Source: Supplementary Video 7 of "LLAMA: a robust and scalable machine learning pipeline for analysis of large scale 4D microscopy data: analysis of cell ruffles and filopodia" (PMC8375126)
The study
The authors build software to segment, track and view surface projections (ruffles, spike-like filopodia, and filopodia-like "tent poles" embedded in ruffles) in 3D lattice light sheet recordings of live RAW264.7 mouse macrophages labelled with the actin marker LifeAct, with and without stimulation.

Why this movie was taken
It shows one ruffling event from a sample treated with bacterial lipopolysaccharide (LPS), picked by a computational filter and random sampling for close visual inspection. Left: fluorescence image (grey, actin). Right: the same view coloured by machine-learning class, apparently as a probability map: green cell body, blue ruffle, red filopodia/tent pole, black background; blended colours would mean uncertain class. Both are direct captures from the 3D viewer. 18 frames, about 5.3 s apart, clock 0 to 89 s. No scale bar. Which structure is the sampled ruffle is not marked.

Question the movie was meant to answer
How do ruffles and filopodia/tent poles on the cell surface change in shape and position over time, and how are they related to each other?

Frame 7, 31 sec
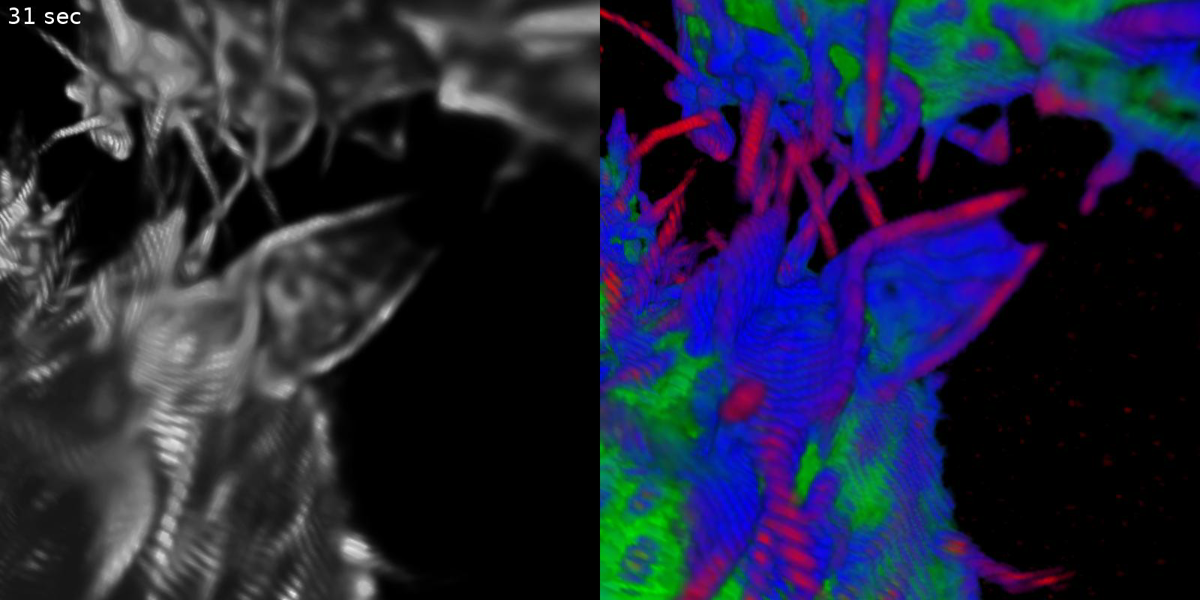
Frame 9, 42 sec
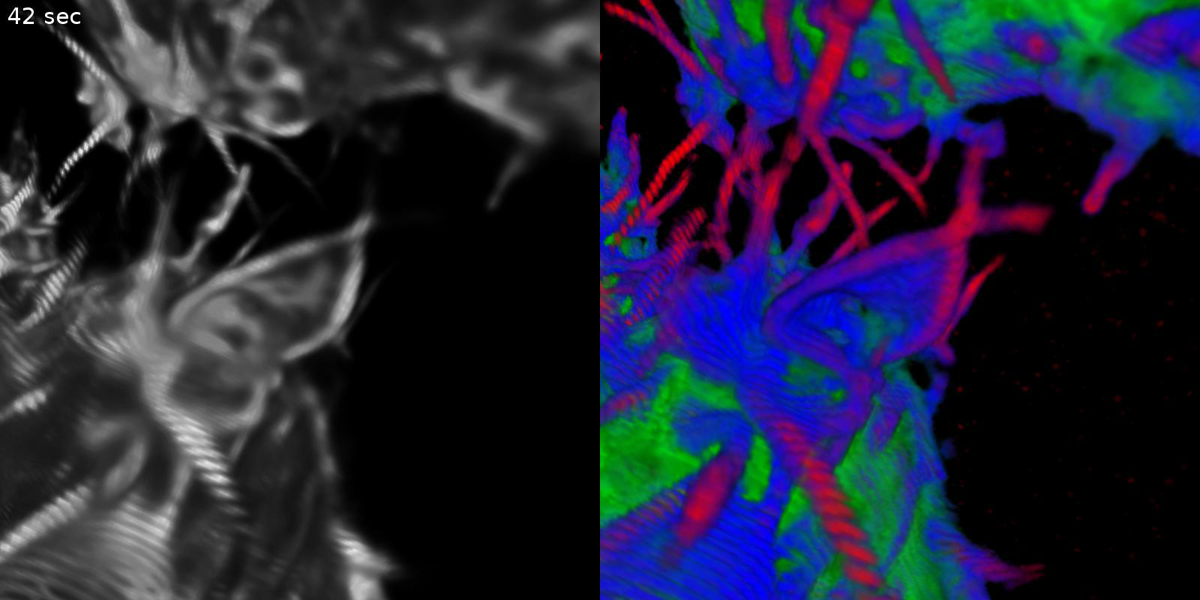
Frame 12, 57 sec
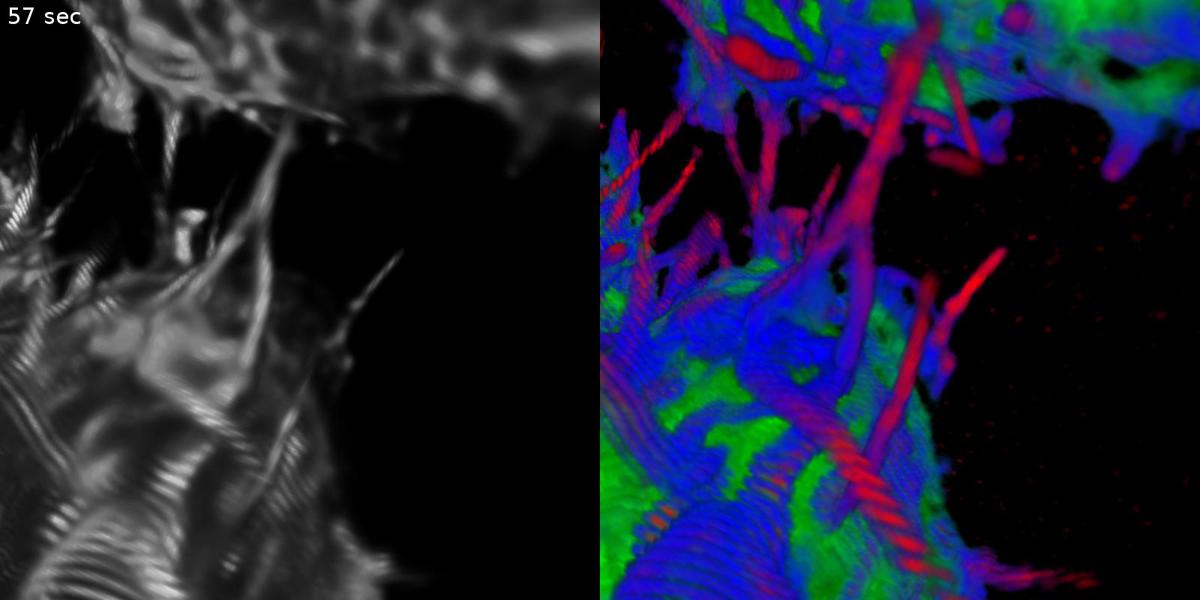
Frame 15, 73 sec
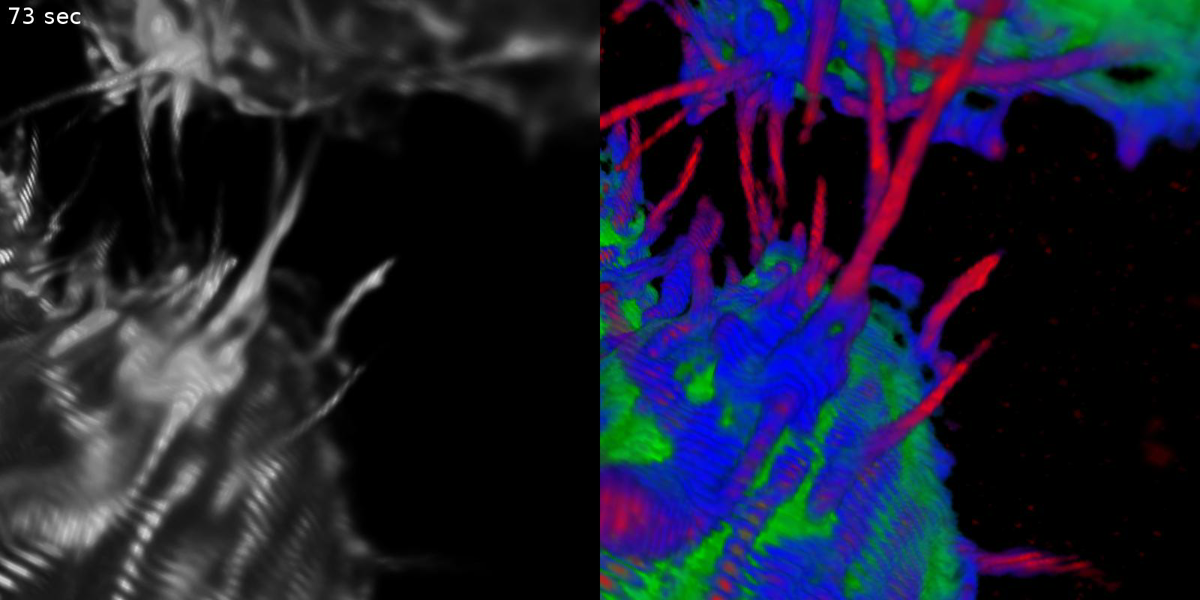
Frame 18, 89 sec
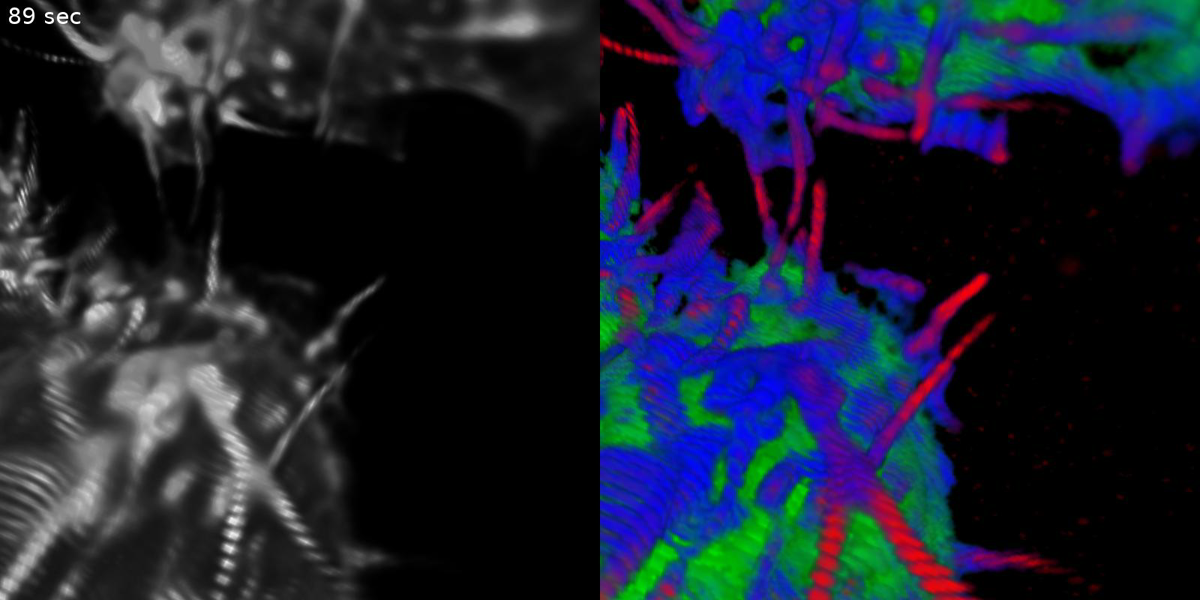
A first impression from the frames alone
Abrupt reversal of the pole pair from across the gap to back over its own cell within one interval. Seen: at 78 s two long spikes reach the facing surface. By 84 s both are gone and a broad fork points the opposite way from the knot; by 89 s its arms have closed toward each other. Inference: the bundled poles may store bending or torsional stress, or be held by contact with the facing surface, and then release. A sudden switch after about 25 s of apparent reach across the gap resembles release more than steady growth or retraction. Fast retraction plus different poles swinging into view is the main alternative.

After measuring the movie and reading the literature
Joined actin spikes change direction within five seconds
On one stimulated macrophage, a joined pair of actin spikes projecting toward a neighbouring cell is replaced, five seconds later, by a fork pointing the opposite way; the movie cannot tell whether the same pair swung round or other spikes took its place, and it does not show a release from contact.

The deciding test, following each pole in depth between 78 and 84 s, cannot be run on this movie, and the model test I could run weakened my first reading.

Macrophages stimulated with LPS raise membrane sheets between actin spikes called tent poles, and the source paper reports rapid twisting of the paired poles around ruffle collapse in 9 of 10 sampled ruffles. Here a pole pair crosses and joins from about 42 s and projects up over the gap until 78 s.

Seen, in 1 event: at 84 s both upward arms are gone and a two-armed fork points down from nearly the same base; at 89 s the fork is narrower. If one arm is the same pole, it turned 106 +/- 4 degrees in projection, after four intervals of 10 degrees or less. Background and nearby spikes stay still.

Not seen: contact with the facing cell. The poles are drawn over that cell, past its edge. Release of stored stress is untested, and one frame per 5 s cannot separate a snap from a steady swing. In 1 of 3 comparable movies, Video 5, poles differ by about 130 degrees between consecutive frames with no facing cell in view, though there too they may be different poles. Videos 4 and 6 show no clear reversal.

Two readings are close. One pair may have swung through the line of sight (45%): the forked shape persists, its opening goes 35, 109, 58 degrees, and the arms change in opposite senses by similar amounts. Or the pair retracted and other poles replaced it (40%): the arms share no pixels between frames, and the knot bears other poles. A rigid pair without roll predicts the wrong stem lengths. With roll it fits, but needs arms over three times the longest seen, and with perspective the swing angle is undetermined. I therefore withdraw any angular rate and any comparison of speed with published filopodial sweeping (0.1-0.5 degrees per second).

All five figures were viewed, the video legends were read in full and the protocol by keyword. None describes this change. What is left as new is one large projected change of direction in a structure whose twisting the same paper reports. It is of modest interest until the raw volumes for 73-89 s are tracked.

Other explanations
1. Different poles: the upper pair retracts and others grow or turn into view. About 40%. For: no shared pixels between the arms of frames 16 and 17; many poles at this knot, including a striped one pointing down in frames 9-14; the rigid-pair model needs very long arms. Against: two arms of over 200 projected px would have to go and two others appear from nearly the same base in about 5 s.
2. Release of stored bending or torsion, or of contact with the facing surface. About 10%; untested. For: slow change for four intervals, then a jump. Against: contact is not shown; comparable direction changes occur in Video 5 with no facing cell in view, 1 movie of 3, which shows only that a facing cell is not needed for such an appearance. Sampling at 5.25 s cannot tell a snap from a steady fast swing.
3. Splice, camera change or rendering. About 5%. Against: still background and neighbouring spikes, ordinary frame difference.

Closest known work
Nearest opened: PMC8375126 (source, by keyword), same movie; reports rapid twisting of pole pairs at ruffle collapse. Left as new: only the large projected direction change in one interval, in 1 event, with pole identity unproven.
PMC8960877 (opened by keyword): single filopodia of other cell types sweep and rotate as their actin shaft twists, mean tip rates 0.1-0.5 deg/s. Same: sweeping about the base. Differs: cell type, single filopodia, averages over time; no rate here can be compared with it.
PMC8355319 (opened by keyword): tent-pole-like filopodia in RAW 264.7, none in primary bone marrow macrophages; cites closure by pole crossing and twisting; no reversal in the passages read.
PMC9630563 (opened by keyword): no match for tent pole or twist.
Condon et al. 2018 J Cell Biol, original tent-pole paper: known from citations, not opened.

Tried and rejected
No-roll rigid Y model and its 6-17 deg/s rate: withdrawn, stem lengths disagree. A first run of the fuller fit returned nothing; the rerun gave solutions that are not unique. Stripe strength did not separate frames 16 and 17 (gray 0.117/0.126 against 0.119/0.150), though frame 18 was higher (0.282/0.160), so it is not used. Splice, drift and saturation checks found nothing. Searches for abrupt filopodial reorientation or swinging gave only the filopodia rotation paper as a close match.

